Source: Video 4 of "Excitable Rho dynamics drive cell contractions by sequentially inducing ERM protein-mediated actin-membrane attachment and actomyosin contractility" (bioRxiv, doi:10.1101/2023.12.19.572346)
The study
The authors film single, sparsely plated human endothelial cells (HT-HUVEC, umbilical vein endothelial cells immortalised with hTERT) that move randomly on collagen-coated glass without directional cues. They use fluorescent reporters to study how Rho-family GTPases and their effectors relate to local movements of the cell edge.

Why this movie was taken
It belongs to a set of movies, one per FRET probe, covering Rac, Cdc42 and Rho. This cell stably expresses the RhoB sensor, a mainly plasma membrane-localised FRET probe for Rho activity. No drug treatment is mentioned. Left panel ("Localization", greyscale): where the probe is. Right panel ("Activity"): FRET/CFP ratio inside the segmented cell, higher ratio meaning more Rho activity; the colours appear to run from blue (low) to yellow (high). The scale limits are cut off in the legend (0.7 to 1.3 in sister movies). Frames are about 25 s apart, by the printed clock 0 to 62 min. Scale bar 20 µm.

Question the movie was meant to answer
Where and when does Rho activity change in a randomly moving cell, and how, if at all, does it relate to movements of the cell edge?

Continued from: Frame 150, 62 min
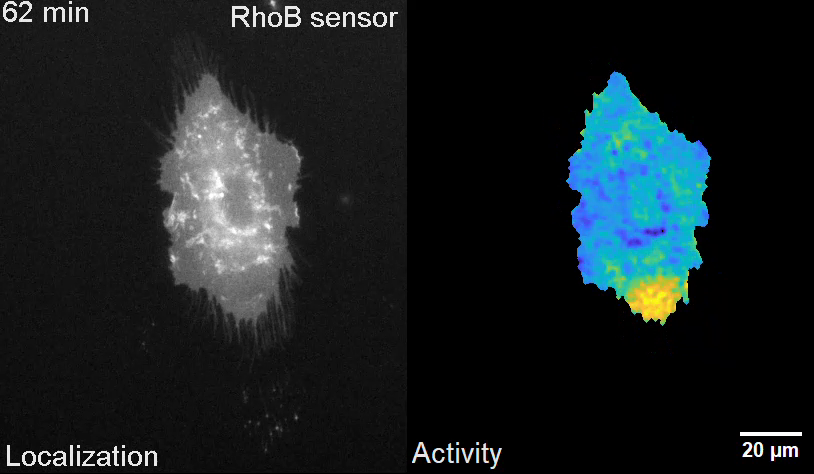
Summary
This endothelial cell keeps remodelling its edges without settling on a front. It shortens from about 140 to 80 µm and widens, while the nucleus shifts only some 5 µm. Local Rho zones switch on and off within minutes, and several travel along the flanks. A side protrusion turns from low to high Rho and withdraws at 5–12 min. Rho rises in the narrow arm's tip before it withdraws, then surges from 17 min; the arm loses some 25 µm by 21 min, leaving retraction fibres, and the stump spreads by 24 min. The opposite end is drawn narrow at high Rho around 26–34 min. Low-Rho lobes spread along the flanks at 35–47 min, and Rho zones then pull flanks in at 50–57 min. At 60–62 min the former rear contracts strongly. Rho probably acts through ROCK and myosin II, and protrusion through Rac-driven actin assembly, but neither was imaged. GEFs and GAPs presumably do the switching.

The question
Largely answered as an association. Edge velocity and nearby Rho are negatively correlated (about -0.4 along the flanks): most fast-retracting edge has above-median Rho, and most fast-advancing edge below-median. The whole cell shows it too: it shrinks when its mean Rho is high and spreads when low (correlation about -0.8, over three rounds). In the sister Rac movie the same measurement is positive (about +0.6), so the sign is not an artefact of moving edges. On average flank Rho starts rising as advance ends and peaks about a minute after the fastest withdrawal. It clearly led in the narrow tip (10–17 min) and one flank (50–53 min). The link is not strict: the side lobe (29 min) and former rear (from 55 min) began withdrawing before strong local Rho, and interior patches were active without nearby retraction. This is one unperturbed cell, so causation remains open.

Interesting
1. Active Rho zones travel along the edge as waves: past the nucleus to the former rear at 26–39 min (about 6 µm/min), and the opposite way on the other flank at 50–58 min (about 7 µm/min). Protruding zones travel similarly at 1–7 and 36–45 min, the second behind the first Rho wave. In other cells, GEF-H1 positive feedback and myosin negative feedback give propagating Rho waves (PMC7710677); here the mechanism is a guess. Image GEF-H1 and myosin, and trigger Rho locally.

2. The active zone at 19 min has a sharp inner border, near which the withdrawal stopped. Positive feedback or an adhesion boundary may define what is removed. This occurs once, and compaction could contribute. Image paxillin alongside Rho and photoactivate Rho in chosen zones.

3. A Rho patch between the nucleus and the originally broader end stays above the cell average for most of the hour, without consistent edge movement. It may tension stress fibres; a non-binding control sensor should exclude artefact.

4. Sensor-bearing puncta stay on the substrate where the old arm lay, from about 31 to 62 min, after the fibres fragment. They could be adhesive remnants or retractosomes, which form within minutes on broken fibres; migrasomes usually take hours (PMC11473597). Test with tetraspanin-4, integrin and electron microscopy.

